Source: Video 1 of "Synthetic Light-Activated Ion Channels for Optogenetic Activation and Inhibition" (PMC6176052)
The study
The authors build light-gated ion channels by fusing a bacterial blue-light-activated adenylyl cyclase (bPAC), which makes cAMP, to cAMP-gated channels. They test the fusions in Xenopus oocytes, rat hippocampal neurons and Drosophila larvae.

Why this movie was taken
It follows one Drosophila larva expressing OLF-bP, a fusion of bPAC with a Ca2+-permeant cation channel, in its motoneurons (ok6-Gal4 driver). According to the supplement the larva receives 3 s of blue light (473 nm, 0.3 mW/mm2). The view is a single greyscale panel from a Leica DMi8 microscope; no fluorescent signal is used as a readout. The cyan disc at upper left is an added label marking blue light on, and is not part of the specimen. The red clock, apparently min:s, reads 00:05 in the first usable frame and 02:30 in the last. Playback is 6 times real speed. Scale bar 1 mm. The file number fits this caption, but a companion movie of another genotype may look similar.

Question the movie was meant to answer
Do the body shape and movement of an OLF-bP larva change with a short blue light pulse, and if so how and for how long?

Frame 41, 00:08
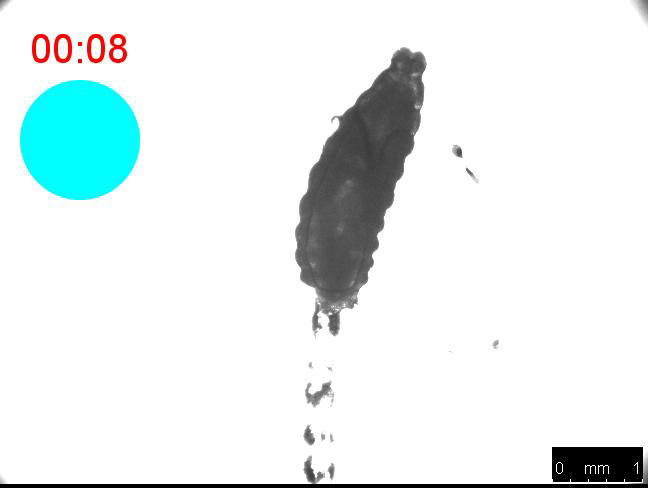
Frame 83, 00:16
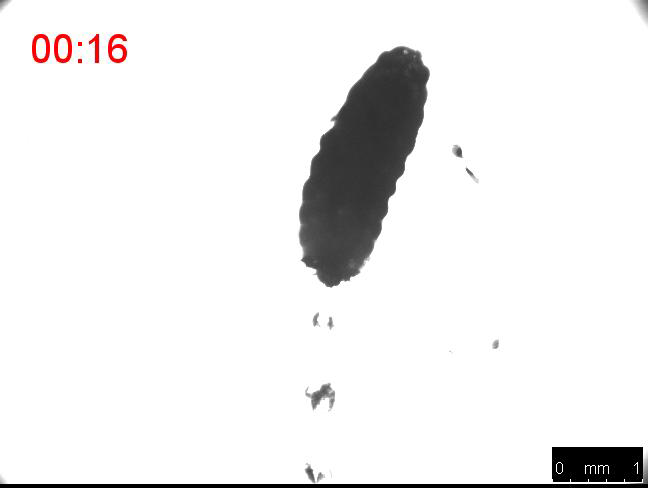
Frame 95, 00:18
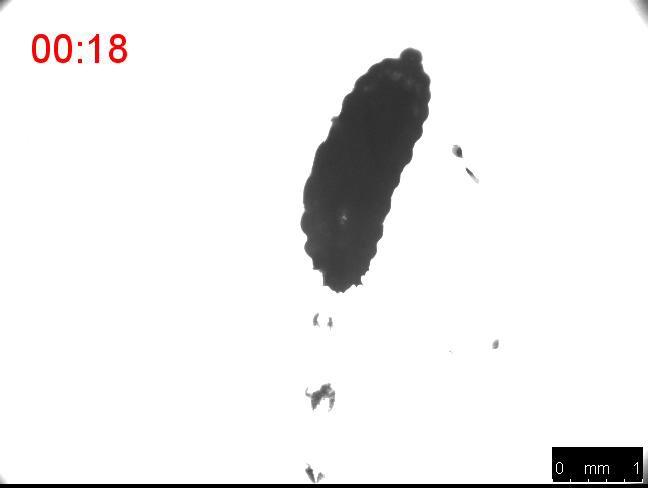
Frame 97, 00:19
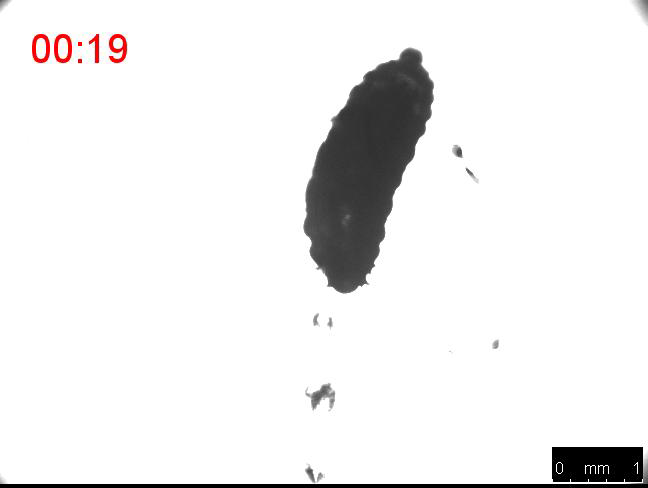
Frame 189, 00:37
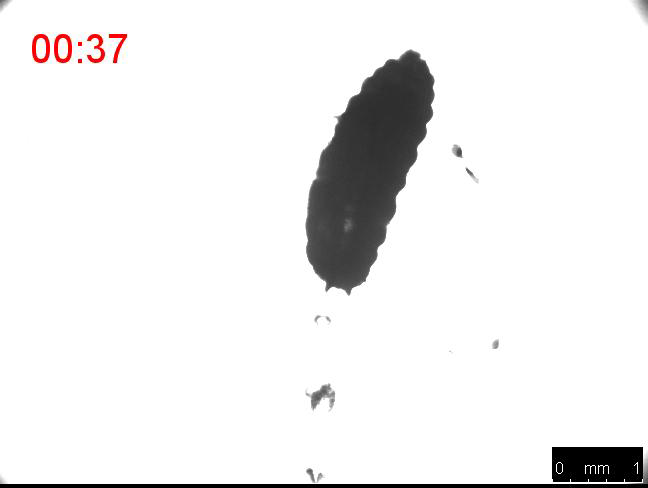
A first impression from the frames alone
The contraction lets go and comes back in darkness, with no second light pulse. Seen: the folded larva (about 2.8 mm) lengthens and smooths to about 3.5 mm by about 00:25, then is short and lobed again by 00:37. Established knowledge: after a short pulse, bPAC activity and cAMP should decay, so the simplest prediction is one contraction that fades steadily. Inference: a single decaying cAMP signal acting directly on muscle drive does not give contraction, release and renewed contraction. A second process must be added. Options are depolarisation block that lifts as cAMP falls through an intermediate range, vesicle depletion and refilling at the neuromuscular junction, Ca2+-dependent inactivation, or a central burst or escape response on top. Depolarisation block is attractive because it predicts a second contraction during the decline, but it is untested. This is one animal.

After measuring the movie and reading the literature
Larva contracts, lets go, contracts again in darkness
In one filmed fly larva (1 of 1 given this flash), a 3-second blue flash to light-sensitive motor neurons caused shortening, most of a release about 18 s after the light went off, and a second full shortening with no second flash; none of eight larvae of the same type in another movie, given a different flash, did this at full size, and the cause is untested.

First, what counts against a general claim: the full cycle is seen in 1 larva and in 0 of 8 larvae of the same construct in Video 3. The tests that would show a cause (spike recording, cAMP, repeats of this pulse, dose series, cut nerve cord) do not exist in these files.

In that one larva the first reader's observation holds. It enters the light about 3.4-3.55 mm long, folds to 2.64 mm by 12-15 s, opens to about 3.3 mm at 25-29 s (70-85% of the loss regained), and is back to 2.67 mm at 36-40 s, before lengthening slowly. Chord length and area cycle too, and the folds visibly vanish and return. Blue light brightens the animal itself, and that brightness does not return, so there was no comparable second pulse; frames are not spliced or repeated.

Two details are added. The release is mostly middle and rear, while the front stays partly folded. The refold runs front to rear over about 8 s. Uniform loss and return of drive would not predict that order.

In Video 3 the mean goes from 3.4 to 2.45 mm, then a plateau near 2.7 mm, then slowly up. Three of eight show small echoes (0.21, 0.13, 0.08 mm); the other five 0.04-0.12 mm. The same measure on a reduced copy of the main movie recovers a 0.7 mm relapse, so resolution alone does not explain the miss. Light dose differs and its stated units conflict. Video 2, the potassium-channel larva, lengthens and stays long for about a minute.

The paper's text calls contraction reversible and does not mention this. Fig. 10A shows one dip and gradual recovery after 1 s, which also counts against a common cycle. Fig. 9A, under constant light, plots a muted version: deep shortening, partial release by about 15 s, slight re-shortening. Part of the release may therefore be general adaptation.

The cause is open. Temporary failure of motor drive (about 40%) fits Fig. 2C, where spikes stop during depolarisation, but that trace shows no second burst on the way down, and the refold order is unexplained. A central or escape-like act (about 40%) explains the order and the lack of repeats, but is slow.

The nearest paper is the source itself; elsewhere, ChR2 larvae simply relax after light-off. I found no report of a second full contraction after one pulse, in a limited search.

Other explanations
Central or behavioural act (escape or crawling attempt) on a slowly fading contraction, about 40%, equal to the favourite. For: head extension and a burst of front and rear lobing at 17-19 s precede release; front stays partly folded; refolding runs front to rear; not repeated at full size in 8 larvae. Against: about 20 s is far slower than a normal stride (established knowledge).
Transmitter depletion and refill, or muscle fatigue, about 10%. For: release under strong drive. Against: second contraction is complete and more lobed; not measured.
Ca2+ block or other channel-level adaptation, about 5%. For: faster current recovery in Ca2+ buffer in oocytes. Against: gives release, not a second full contraction.
Wetness, grip or tail contact with the ring left behind, about 5%. For: tail reaches the ring in frames 111-161. Against: folds vanish and return over the body.
Hidden second pulse or splice: excluded for pulses of similar strength.

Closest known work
Nearest: PMC6176052 (source, opened). Same construct and animal; Fig. 9A plots a muted contraction, partial release and slight re-shortening in constant light. Left as new: a near-full-size release and complete second contraction in darkness after a single short pulse, in 1 larva, with front-to-rear refolding.
PMC4971487 (opened, passages): ChR2 in larval motor neurons, 5 s light; contraction, then relaxation to the original length after light-off; no renewed contraction in passages read.
PMC13183466 (opened, passages): cyclic ChR2 light, contraction and relaxation locked to light; no second contraction in darkness in passages read.
PMC8522238 (opened, passages): bPAC variants in ok6 motoneurons; no such length response in passages read.
Abstract or opening only, not opened: PMC3904216 (ChR2 over-drive causes depolarisation block), PMC3416767 (bistability at depolarisation block), PMC6029800 (halorhodopsin, inhibition then excitation of larval contraction on repeated stimulation).

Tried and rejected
Second light pulse, splice, repeated frames (rejected). Segmentation artefact (rejected: axis length, chord, area and lobing agree). Poor resolution as the sole reason for the miss in Video 3 (rejected: this movie reduced to about 4.5 px/mm still gives 0.70 mm relapse, against 0.67 mm at full size; Video 3 larvae give 0.04-0.21 mm with frame noise 0.02-0.045 mm; the reduced copy is cleaner than a real FIM image, and the 4.5 px/mm scale is approximate). Ribbon-length estimate in Video 3 was unreliable and dropped. Tracks of larvae 0 and 2 merge after 125 s, outside the window used. Fig. 8A speed dips not used as support for length. My earlier wording 'relaxed almost fully' was too strong and is replaced by 70-85%.

